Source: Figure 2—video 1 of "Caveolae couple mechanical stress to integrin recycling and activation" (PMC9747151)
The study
The authors use mouse embryonic fibroblasts with and without caveolin-1, a core protein of caveolae (small plasma membrane invaginations), to study how caveolae and integrins interact when cells sense mechanical force.

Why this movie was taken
It is an example of the magnetic tweezers method. Cells were plated on fibronectin-coated coverslips and 3 µm coated magnetic beads were allowed to attach to their surface. A magnetic tip then applied a pulsed force (1 Hz, 1 nN); in the methods, force is applied for 2 or 3 min. Single panel, greyscale differential interference contrast (DIC), 60× objective, 37°C, no fluorescent marker. The tip is seen as a black shadow; the caption places it to the right, but in this file the large dark area is on the left. Genotype and bead coating (fibronectin or concanavalin A) are not stated for this movie. The methods give 250 frames/s for recording; the interval in this file is not stated. No clock or scale bar is visible.

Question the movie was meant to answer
How do a surface-attached magnetic bead and the cell behave while a pulsed magnetic force is applied?

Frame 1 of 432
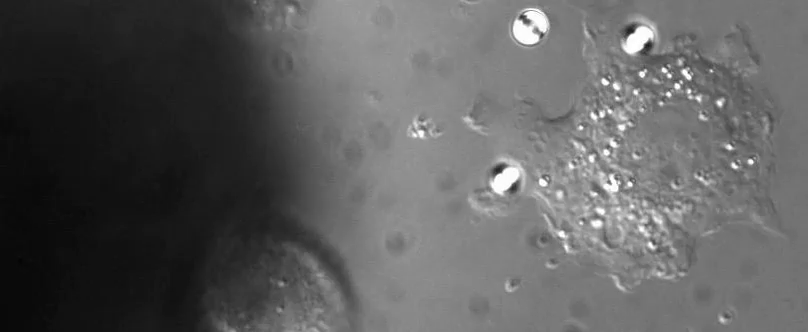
A mouse embryonic fibroblast is spread on fibronectin, gripping the coverslip through integrins that connect, via adaptors such as talin, to contractile actin. In fibroblasts generally, this linkage lets a cell feel force, and a repeatedly pulled integrin-bound bead is often held more stiffly as adaptors and actin are recruited. Caveolae, which need caveolin-1, can flatten to release membrane under tension and may influence that response. The magnetic tip will pull the beads in 1 Hz pulses, so bead displacement will report how compliant the local membrane, cortex and adhesion are. If the coating is fibronectin, the load goes through integrins; concanavalin A would instead bind surface sugars more generally.

For now the fibroblast is flat and anchored: its margin curves inward between extended points, as expected of an edge under contractile tension. Refractile granules, probably vesicles or lipid droplets, surround a smoother region that is likely the nucleus. One bead sits at the thin margin facing the tip and another at the upper edge; both seem cell-associated, while a third lies over apparently bare substrate and may be a useful comparison. A rounded, probably poorly spread cell lies by the tip's shadow. One frame cannot show whether force is already on, or how firmly any bead is bound.

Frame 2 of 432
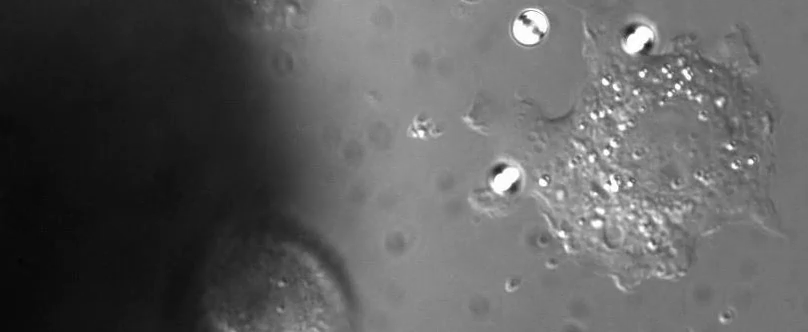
The fibroblast shows no resolvable mechanical response over this single step. The bead at the thin margin and the one at the upper edge keep their positions relative to the cell, and the concave edge between its anchored points keeps its shape. The granules also hold their arrangement around the probable nucleus, with no consistent drift toward the tip that would suggest load spreading into the cytoplasm. Crowding and the cytoskeleton probably restrict them over so short a time, and the slight differences in their texture are no larger than frame-to-frame flicker.

This stillness does not yet show that the bead attachments are stiff. The force may be off, both frames may fall at the same phase of a pulse, or the displacement may be too small to see. The bead over bare substrate is equally still, so it cannot yet separate cell resistance from absence of pull.

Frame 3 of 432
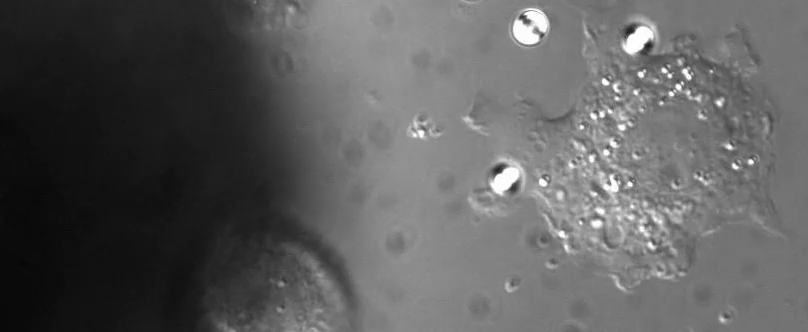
The fibroblast again shows no resolvable mechanical response. Its two associated beads hold their positions, and the bead over bare substrate is equally still, so there is still no sign of a pull that the attachments are resisting.

Inside the cell, the granules around the probable nucleus keep nearly the same spacing, with only sub-granule shifts in no common direction. One granule in the upper cluster looks more crescent-shaped than before. It may have rotated or moved slightly in depth, but a single such change is within the flicker seen earlier and does not suggest that load is reaching the cytoplasm. Granules held in a crowded, actin- and microtubule-filled cytoplasm would probably jiggle locally like this without any external force.

The unchanged bead and granule positions give a resting reference: a bead displacement during a pulse would have to exceed this jitter to count as a response.

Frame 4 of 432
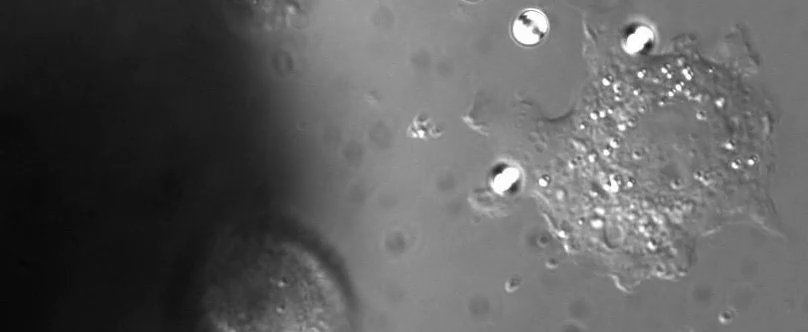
The fibroblast remains mechanically quiet, with no resolvable movement of either associated bead relative to the thin margin or the upper edge. The bead over bare substrate is also still, so this step gives no independent sign that force is on, and the cell's stillness cannot be credited to stiff integrin or membrane attachments.

Inside the cell, the granules keep their spacing around the smooth, probable nuclear region. The granule in the upper cluster that had looked crescent-shaped still does, and it has not travelled, so a slight turn or change in depth remains possible but transport along microtubules is not supported. Larger organelles are probably held in place by the surrounding cytoskeleton over this short, unstated interval. The concave edge between anchored points is also unchanged, consistent with contractile tension and substrate adhesion staying in balance.

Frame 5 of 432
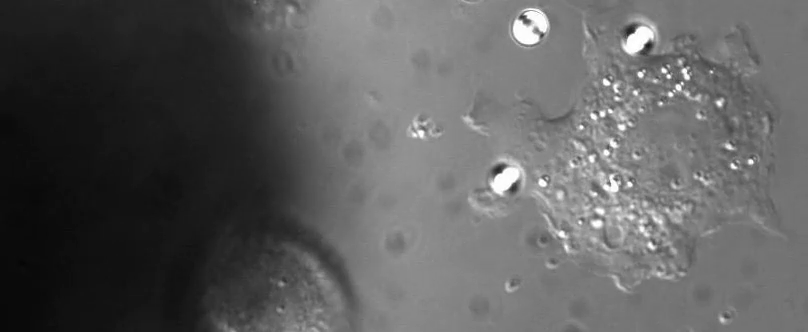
The fibroblast remains at mechanical rest at this resolution. Both associated beads keep their positions against the margin and upper edge, and the granules next to the upper bead hold their spacing, so no local strain is spreading from that attachment into the nearby cytoplasm.

The crescent-shaped granule keeps both its shape and its place, so its earlier change was probably a small turn or focus shift rather than the start of transport. Granules bordering the smooth, probable nuclear region also stay put, giving no hint that the nucleus is being displaced. All three beads, including the one over bare substrate, have now been still through five successive frames, so force is probably not on yet. This stillness is best taken as the unloaded state of the cell, and it says nothing about adhesion stiffening or an effect of caveolae.

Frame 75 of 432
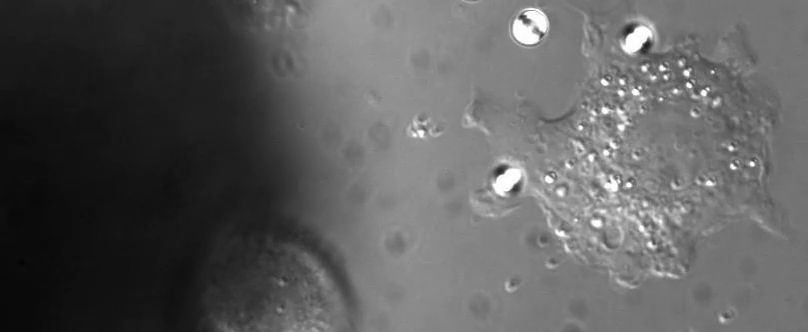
The fibroblast is actively remodelling while its bead attachments hold. Relative to the unmoved bare-substrate bead, the thin-margin bead sits slightly farther from the tip and the upper bead slightly nearer it. Using the 3 µm beads as scale, these are offsets of roughly 0.1–0.2 µm. They build up slowly and in opposite directions, with no back-and-forth swing, so they probably report the cell's own cortical movement rather than magnetic pull.

The granules beneath the upper bead have changed neighbours. The granule beside the marginal bead has looped about 1.5 µm away from its starting point and come most of the way back, and now lies about 0.5 µm farther inward. Such out-and-back travel with no bead moving fits motor transport and active cytoplasmic agitation, not strain from a bead. At the margin, the tip-facing lamella has changed contour, the lower spike has become blunter and the far edge is more irregular, as actin protrusion and contraction could produce without external force.

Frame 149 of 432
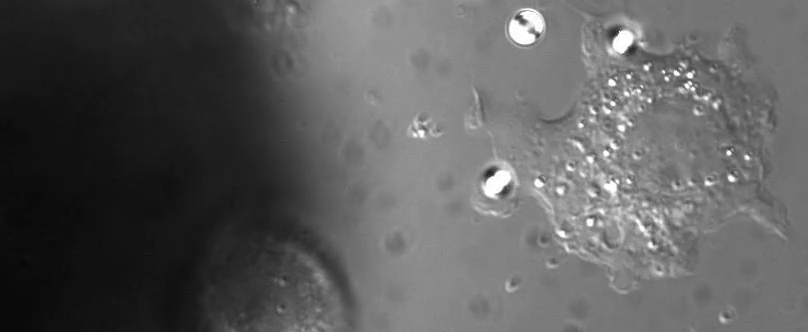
The magnetic pull has come on, and the fibroblast's attachments yield while still holding both beads. It starts abruptly: at frame 107 all three beads jump tipward together. After that first pulse the marginal bead recoils almost fully, while the upper bead keeps about a quarter of its displacement. By now each pulse swings the cell's beads by roughly 0.5–0.7 µm with large recoil, as an elastically tethered load would. Even at their most relaxed they lie about 0.5 µm (marginal bead) and 0.9 µm (upper bead) closer to the tip than before, so the tethering membrane and cortex have probably crept, with active remodelling as a possible contributor.

Deformation stays local: cytoplasm 2–3 µm from a bead's centre follows each pull by only about a twentieth of the bead's swing, and the deeper concave edge is unchanged. The granule beside the marginal bead has shifted about 0.8 µm tipward, partly before the first pull, so transport is likelier than dragging. The tip-facing lamella had also narrowed to a spike, with a thin strand running to the bead, before force began, so this was the cell's own retraction.

The bead over bare substrate also swings, by about 0.3 µm, and kept about half of its first displacement. Pulses recur about every 4.5 frames.

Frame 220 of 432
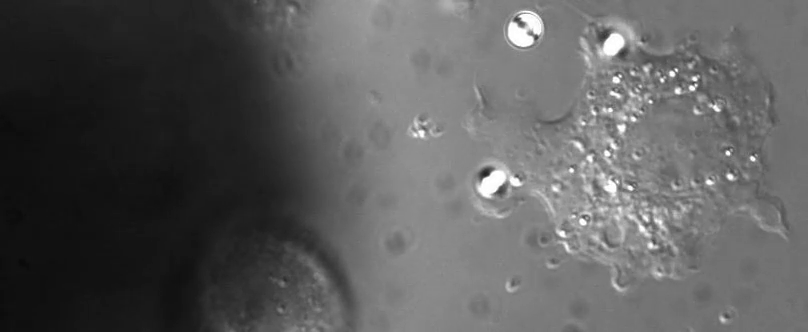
The fibroblast still holds both beads under pulsed pull, and its attachments deform mostly reversibly with a slow, unrecovered component. Compared at rest between pulls, the upper bead lies about 0.9–1.0 µm closer to the tip than before and the marginal bead about 0.5 µm, so both sites are yielding, the upper one about twice as far. This suits a viscoelastic membrane-cortex tether that creeps, though active remodelling could also carry the beads.

Swings of about 0.4–0.6 µm are smaller than earlier, but the bare-substrate bead also swings less, about 0.2 µm. That does not establish integrin-dependent stiffening.

The granule beside the marginal bead has moved almost 2 µm tipward, outpacing the bead, and now lies next to it while hardly following its swings. Motor transport or cytoplasmic flow is therefore more likely than dragging by the bead. The tip-facing lamella has spread again around its spike, probably by actin-driven protrusion, while the rear projection has swollen. The deep concave edge persists, so large-scale anchorage remains intact.

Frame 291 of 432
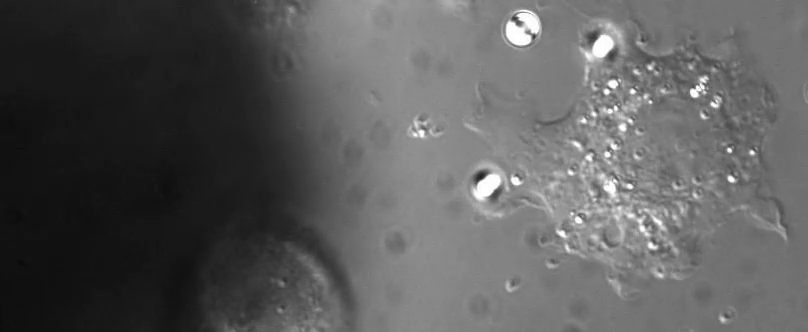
The fibroblast still tethers both beads, and both attachments keep yielding under the same pulsed pull, though unequally. Compared at rest between pulls, the upper bead lies about another 0.5–0.6 µm nearer the tip and the marginal bead about 0.25 µm. Creep at both sites is slower than before, and the upper site still gives about twice as far. Local differences in cortex or adhesion probably explain this, though active remodelling could also carry the upper bead.

The marginal bead swings about 0.45 µm per pulse and the upper bead about 0.55 µm, close to their previous values, while the bare-substrate bead swings slightly under 0.3 µm. The slower creep therefore comes without clear further stiffening. The membrane fold beside the upper bead deforms with each swing, but the deep concave edge does not, so strain remains local.

The granule beside the marginal bead has stopped advancing and stays put as the bead swings, fitting intermittent transport rather than mechanical dragging. The lower margin has ruffled and the swollen rear projection has narrowed to a point, probably through ongoing actin turnover and retraction.

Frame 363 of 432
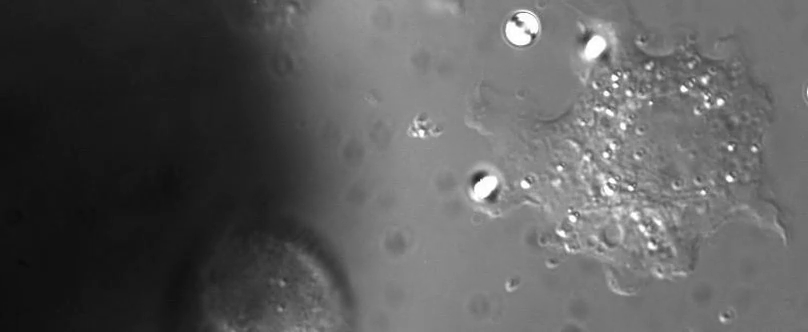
The fibroblast keeps both beads tethered, and the difference between the two sites persists. Compared at the same pulled phase, the upper bead lies another 0.6 µm closer to the tip and the marginal bead about 0.2 µm, so both attachments are still creeping, the marginal one more slowly. In each pulse most displacement comes early, a little more follows while force is held, and release is quick, as expected of a viscoelastic membrane-cortex linkage. Swings have fallen to about 0.3 µm at the marginal bead and 0.4 µm at the upper one, while the bare-substrate bead still swings slightly under 0.3 µm. Since the pull on that bead has not obviously weakened, the cell's own tethers may be stiffening or recoiling less fully.

The granule beside the marginal bead has moved well inward and now lies about 0.8 µm farther in, yet it is moving back toward the bead steadily through both release and pull. That bidirectional, phase-independent motion strengthens the case for motor transport. The refractile cluster beside the probable nucleus has also dispersed.

The tip-facing spike has become a scalloped lamella and the lower ruffle a rounded lobe, probably through actin turnover. The deep concave edge still holds.

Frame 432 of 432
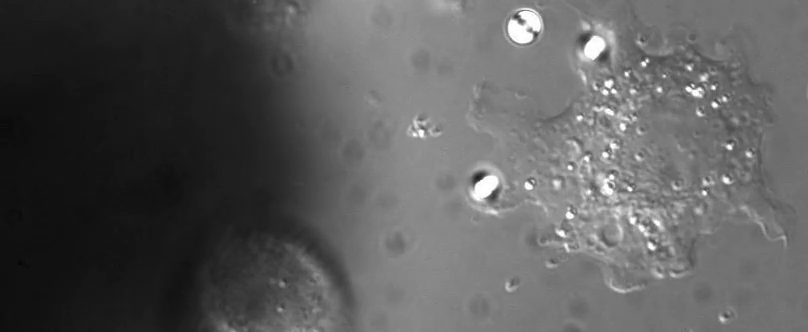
The fibroblast still holds both beads in the last frames under pulsed load, and yielding continues mainly at the upper site. Compared at the same pulled phase, that bead has crept about another 0.3–0.4 µm tipward, so its relaxed position now nearly matches its earlier pulled one; the marginal bead has crept at most 0.2 µm. In each pulse most displacement and recoil are rapid, with smaller tails, as for a viscoelastic membrane-cortex link. Swings of about 0.3–0.4 µm are roughly half those of the first pulses, whereas the bare-substrate bead's swing, about 0.27 µm, has fallen by only about a sixth. A fading pull is therefore an unlikely full explanation, and local stiffening is plausible. Passive strain stiffening or incomplete recoil would look the same, so neither integrin reinforcement nor a caveolar contribution can be inferred.

Granules above the probable nucleus have gathered into tighter groups, probably through motor transport, and hold their arrangement through the pulse. The granule beside the marginal bead first returned further toward it, then reversed by about 1 µm, and has now paused slightly farther inward. The lower lobe has broadened and the rear edge has become wavy, probably through actin turnover, while the deep concave edge stays anchored.

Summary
The fibroblast grips the coverslip by its adhesions while membrane, cortical actin and any bound receptors tether the beads. Frames 1 to 106 are a resting baseline: no bead shows any motion at the pulse period, so the small bead shifts by frame 75 came from the cell's own activity. Pulses then begin abruptly at frame 107 and recur about every 4.5 frames. If each is 1 s, the baseline lasts about 24 s and loading about 73 s.

Each pull moves the beads tipward and they mostly recoil, the upper bead incompletely from the first pulse. By frame 432 the upper bead had moved about 3.5 µm and the marginal bead about 1.7 µm, as a viscoelastic tether that creeps would allow. Because this tipward drift starts with force at both beads, load probably drives it, though remodelling may contribute. Lamellae protruded and retracted and granules moved throughout, including before force, probably through actin turnover and motor transport, while the deep concave edge stayed anchored.

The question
Partly answered. Under pulsed force the beads oscillate with partial recoil and creep toward the tip without detaching, while the cell stays spread; strain fades within a few micrometres of each bead. Swings fell by about half, from 0.64 to 0.30 µm (marginal) and 0.77 to 0.40 µm (upper), whereas the bare-substrate bead's fell only from 0.32 to 0.27 µm. Local stiffening is therefore plausible, as in reinforcement of bead attachments reported for such fibroblasts (PMC9859760), but force at each bead is uncalibrated and passive strain stiffening or incomplete recoil would look alike. With genotype and coating unstated and no comparison cell, neither integrin reinforcement nor a role of caveolin-1 can be judged.

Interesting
1. The upper bead creeps about twice as far as the marginal bead although it lies farther from the tip, where force is usually weaker. Local cortex or adhesion strength may differ. The difference is clear, its cause uncertain. Calibrate force at each bead and image actin and talin or vinculin around both.

2. The granule beside the marginal bead loops about 1.5 µm before any force, then moves tipward, pauses and moves inward while hardly following the pulses. Motor transport is likely, so organelles near a loaded bead may be largely uncoupled from it (moderately sure). Track labelled organelles with and without nocodazole.

3. The bead over apparently bare substrate also swings, about 0.3 µm, keeps about half of its first displacement and then hardly creeps. It may be held by the fibronectin coat or by a lamella too thin for DIC; some of the motion may be rolling (low confidence). A membrane dye and beads on cell-free fibronectin would distinguish these.

